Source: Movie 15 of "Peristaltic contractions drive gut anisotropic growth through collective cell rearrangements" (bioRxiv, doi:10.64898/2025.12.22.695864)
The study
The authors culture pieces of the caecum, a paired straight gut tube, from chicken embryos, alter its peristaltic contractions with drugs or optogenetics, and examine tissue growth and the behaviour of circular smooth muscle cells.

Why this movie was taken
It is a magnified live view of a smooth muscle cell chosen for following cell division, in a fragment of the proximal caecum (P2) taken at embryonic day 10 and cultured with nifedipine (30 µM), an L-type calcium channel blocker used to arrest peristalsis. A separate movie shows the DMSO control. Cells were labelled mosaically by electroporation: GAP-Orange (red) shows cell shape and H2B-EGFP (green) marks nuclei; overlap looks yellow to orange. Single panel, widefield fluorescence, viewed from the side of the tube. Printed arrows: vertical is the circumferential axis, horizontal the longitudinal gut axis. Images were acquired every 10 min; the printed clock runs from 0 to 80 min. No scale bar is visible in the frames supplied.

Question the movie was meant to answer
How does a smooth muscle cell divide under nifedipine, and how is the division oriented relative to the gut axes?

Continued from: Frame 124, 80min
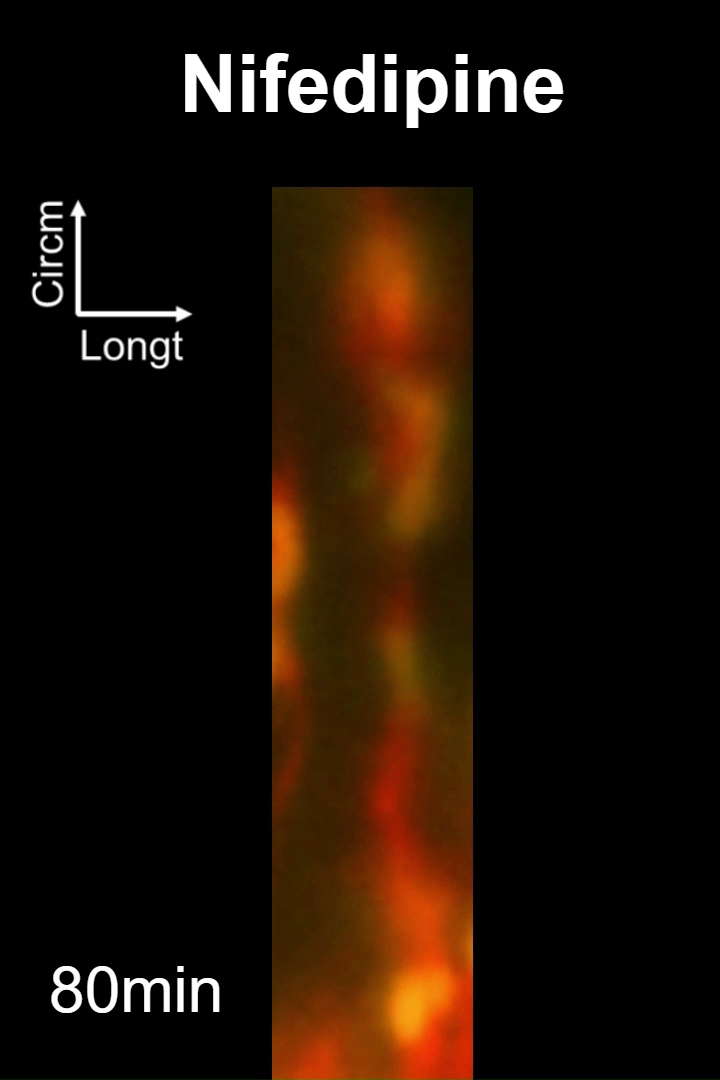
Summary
Embryonic circular muscle cells wrap around the gut tube and can divide while part of the contractile ring. Nifedipine blocks the L-type calcium entry that drives their peristaltic shortening. This movie is too sparse to show contraction stopping, but the study's separate 10-min movie of a nifedipine-treated P2 fragment shows no contractions, whereas its DMSO counterpart contracts repeatedly. At 0–10 min the followed cell was spindle-shaped and nearly circumferential. By 20 min its H2B-EGFP was shorter and brighter, probably because its chromosomes were condensing. At 30 min the chromatin formed a metaphase plate along the gut axis, so the spindle lay around the ring, and the cell body had partly rounded between circumferential processes. By 40 min the sister chromosomes had separated circumferentially and the body had slimmed. At 50–60 min the daughter nuclei re-formed, lengthened and drew about a fifth closer, with a GAP-Orange band between them. By 70 min they had spread apart again along the ring. By 80 min the lower daughter was slender and the upper one could no longer be told reliably from the neighbouring strand. Neither a furrow nor abscission was resolved. The whole labelled group also shifted together, probably by tissue movement or drift.

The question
The movie answers the question clearly for this cell and only partly for muscle cells under nifedipine. The cell went from probable chromosome condensation to separated sisters in about 20 min, and divided circumferentially. The longitudinal plate at 30 min and the sister masses at 40 min show this best; the line between the sisters lay within about 10 degrees of the ring axis and stayed there to 70 min. The cell in the matching DMSO movie behaves alike, with a plate at 30 min and sisters within about 10 degrees of the ring axis from 40 min. Ongoing L-type channel activity was therefore not needed for circumferential division here, provided the block was effective in this fragment. Completion of cytokinesis and the daughters' later arrangement remain unresolved. One cell per condition cannot show whether nifedipine changes the distribution of division angles; that needs many divisions.

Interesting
1. The dividing cell may keep its circumferential processes through mitosis: its body widened by about a third at metaphase, yet GAP-Orange continued on both sides at 30 and 40 min. Other mammalian cells in 3D collagen also divide while elongated, along their long axis (PMC4872764). Retained shape or anchorage could guide the spindle and keep the ring intact. Confidence is moderate, because the processes could belong to labelled neighbours. Sparser labelling with confocal imaging, then laser-cutting one process before metaphase, would test this.

2. The sister nuclei first drew together, from 40 to 60 min, and then spread apart along the ring by 70 min beyond the shared tissue shift. They may recoil as the spindle disassembles and then be carried outward as each daughter re-elongates. Confidence is moderate for the movement and low for the cause. Confocal imaging every minute with microtubule and myosin reporters would test it.

3. A second cell beside the upper strand probably divided around the ring, with a transverse H2B-EGFP bar at 60 min and two masses at 70 min, within about 15 degrees of the ring axis and spaced like the first cell's sisters. Nearby divisions could reflect local mitogens or shared lineage, or chance. Confidence is moderate for the division and low for any link. Wider 3D tracking could test for clustering, with clonal labels testing lineage.

